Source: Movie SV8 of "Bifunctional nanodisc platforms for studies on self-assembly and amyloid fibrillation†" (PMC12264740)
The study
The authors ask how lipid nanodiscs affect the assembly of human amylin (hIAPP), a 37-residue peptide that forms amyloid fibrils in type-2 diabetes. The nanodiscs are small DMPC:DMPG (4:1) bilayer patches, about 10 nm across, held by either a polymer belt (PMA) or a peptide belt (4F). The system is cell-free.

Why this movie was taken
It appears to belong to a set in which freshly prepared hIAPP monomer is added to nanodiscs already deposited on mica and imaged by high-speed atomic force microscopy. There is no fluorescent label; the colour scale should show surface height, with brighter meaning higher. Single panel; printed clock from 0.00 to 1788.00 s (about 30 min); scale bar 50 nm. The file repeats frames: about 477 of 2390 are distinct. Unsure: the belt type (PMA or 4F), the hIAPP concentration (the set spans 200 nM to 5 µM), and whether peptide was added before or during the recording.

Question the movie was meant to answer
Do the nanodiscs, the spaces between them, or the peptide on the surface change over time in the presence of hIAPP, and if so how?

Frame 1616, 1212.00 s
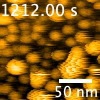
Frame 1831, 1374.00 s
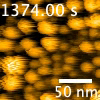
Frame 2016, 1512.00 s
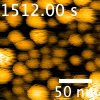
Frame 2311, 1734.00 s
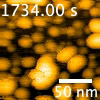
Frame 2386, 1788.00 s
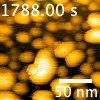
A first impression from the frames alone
A low disc seems to collapse into irregular, grainy material between 1584 and 1635 s, a late loss the notes do not describe. Seen: the pair keeps nearly constant spacing, so it can be followed from about 1074 s through 1278, 1512, 1533 and 1584 s, with both members rounded. By 1635 s the upper-right member is angular, grainy and less distinct, and at 1686 s it is fainter and pointed. Its partner stays round. Weak granular material lies between it and the oval, already faintly present at 1584 s, and the notes see it flicker to the end. Inference: the belt may have failed, so that lipid (with or without peptide) spread on the mica. The position suggests it may be the disc that shrank near 1220 s. If so, one disc failed in two steps, and the earlier shrinkage was not a stable end state. Tip damage is the main alternative, and I cannot prove the identity from contact sheets.

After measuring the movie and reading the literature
No late nanodisc collapse after aligning the scans
One membrane disc that seemed to fall apart late in the movie keeps its height and area once all scans are aligned; its pointed shape is real but appeared about seven minutes earlier, together with a smaller change in its partner.

The claim was that one low nanodisc broke down into grainy material between 1584 and 1635 s. The tests it needs are: same object throughout, lasting loss relative to other discs, a partner that does not change, and gain in the neighbouring patch. The first passes and the other three fail. A no-peptide control of equal length does not exist among the five movies opened, so cause could not be tested.

I aligned every 3 s scan to one reference, then to half a pixel on the neighbours with the suspect left out. The pair is the same two objects, out of view about 1299-1500 s. From 1530-1586 to 1635-1695 s the suspect changed by +1.1% against all low discs, fifth from the bottom of 15, and its partner by -0.8%. Against two neighbours alone it changed by -0.035 (95% CI -0.074 to +0.002) and the partner by -0.056. Its footprint ran between 86 and 113 px with no lasting fall. The pale patch gained nothing.

Results against this reading: at 1611-1632 s the suspect was the lowest of 15 discs, though by only 5.4%, and at 1743-1789 s it was 7.2% lower (partner 14.3% lower). A brief reversible dip is not excluded.

Why it looked ragged is less sure. I first blamed a rough scan across the field at 1635 s, but only 6 of 17 discs were unusually rough and the pair's scan lines were not. In raw pixels the suspect was at the 84th percentile of its own late scans and the partner at the 99th, so graininess was not special to it. Scan variation on an already pointed disc is the likeliest account, but that is inference.

The measure can see change: between 1060-1195 and 1230-1281 s the suspect fell 24% (lowest of 10 discs), shrank from 144 to 88 px and became pointed. The partner fell 17% (second of 10) and the background rose, so that event is not clearly private to one disc and its cause is untested. The guess that both observations concern one disc is right; the second step is not found.

The source paper's Fig. S3 prints this recording at 1671 s as 4F discs with 0.2 uM hIAPP, so it is SV3, not SV8, and the disc is compact there. Figs 1, 2 and S1 show no such failure. The nearest outside paper opened, PMC4115230, reports disc disintegration by a cationic peptide; this record adds no late case of it. The result concerns one disc in one movie and says nothing about nanodiscs in general.

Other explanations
1. Late belt failure with lipid spreading: about 0.03. For: angular look; lowest of 15 at 1611-1632 s. Against: recovery to rank 5 of 15, no footprint loss, no gain in the gap.
2. Small reversible dip at about 1611-1632 s (soft disc, tip push or a brief loss): about 0.1. For: 7 scans at -5.4% (15-disc reference) or about -0.09 (two references). Against: 1.3 SD of the disc spread, partner also down (rank 3 of 15).
3. Field-wide rough scan at 1635 s: about 0.1 as the main cause. For: field-median roughness rank 95%. Against: only 6 of 17 discs, and little line jitter at the pair's rows.
4. Wrong object: under 0.03; registration across the gap and constant spacing.
5. Two-step failure of one disc: first change seen, second not found. The first is not isolated, since the partner changed too (rank 2 of 10) while the background rose; peptide, tip and display-scale causes are untested.

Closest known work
Nearest opened: PMC12264740 (source, opened): same recording printed at 1671 s; says hIAPP fills spaces and disc height changes little; follows no single disc through a loss.
PMC4115230 (opened, passages): cationic arenicin-2 disintegrates MSP nanodiscs with PC/PG lipid; same idea of peptide breaking discs, different peptide and belt, and not a single-disc AFM record in the passages read.
Not opened, search listing only: PMC7496922 (HS-AFM tip can disturb weak binding), PMC7352471 (HS-AFM of amylin).
Left as new: nothing for the late collapse, which is not found.

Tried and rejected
Chain registration with a wrong clock was redone. First height measure (85th percentile in a circle) replaced by smoothed peak after subpixel alignment. Field-wide rough scan at 1635 s proposed from five discs, then not supported with 17 discs and raw pixels. Lasting graininess: not found, though that measure is affected by half-pixel interpolation. Gain in the gap patch: none. Heights in nm cannot be recovered; contrast shifts around 1200 and 1740 s.

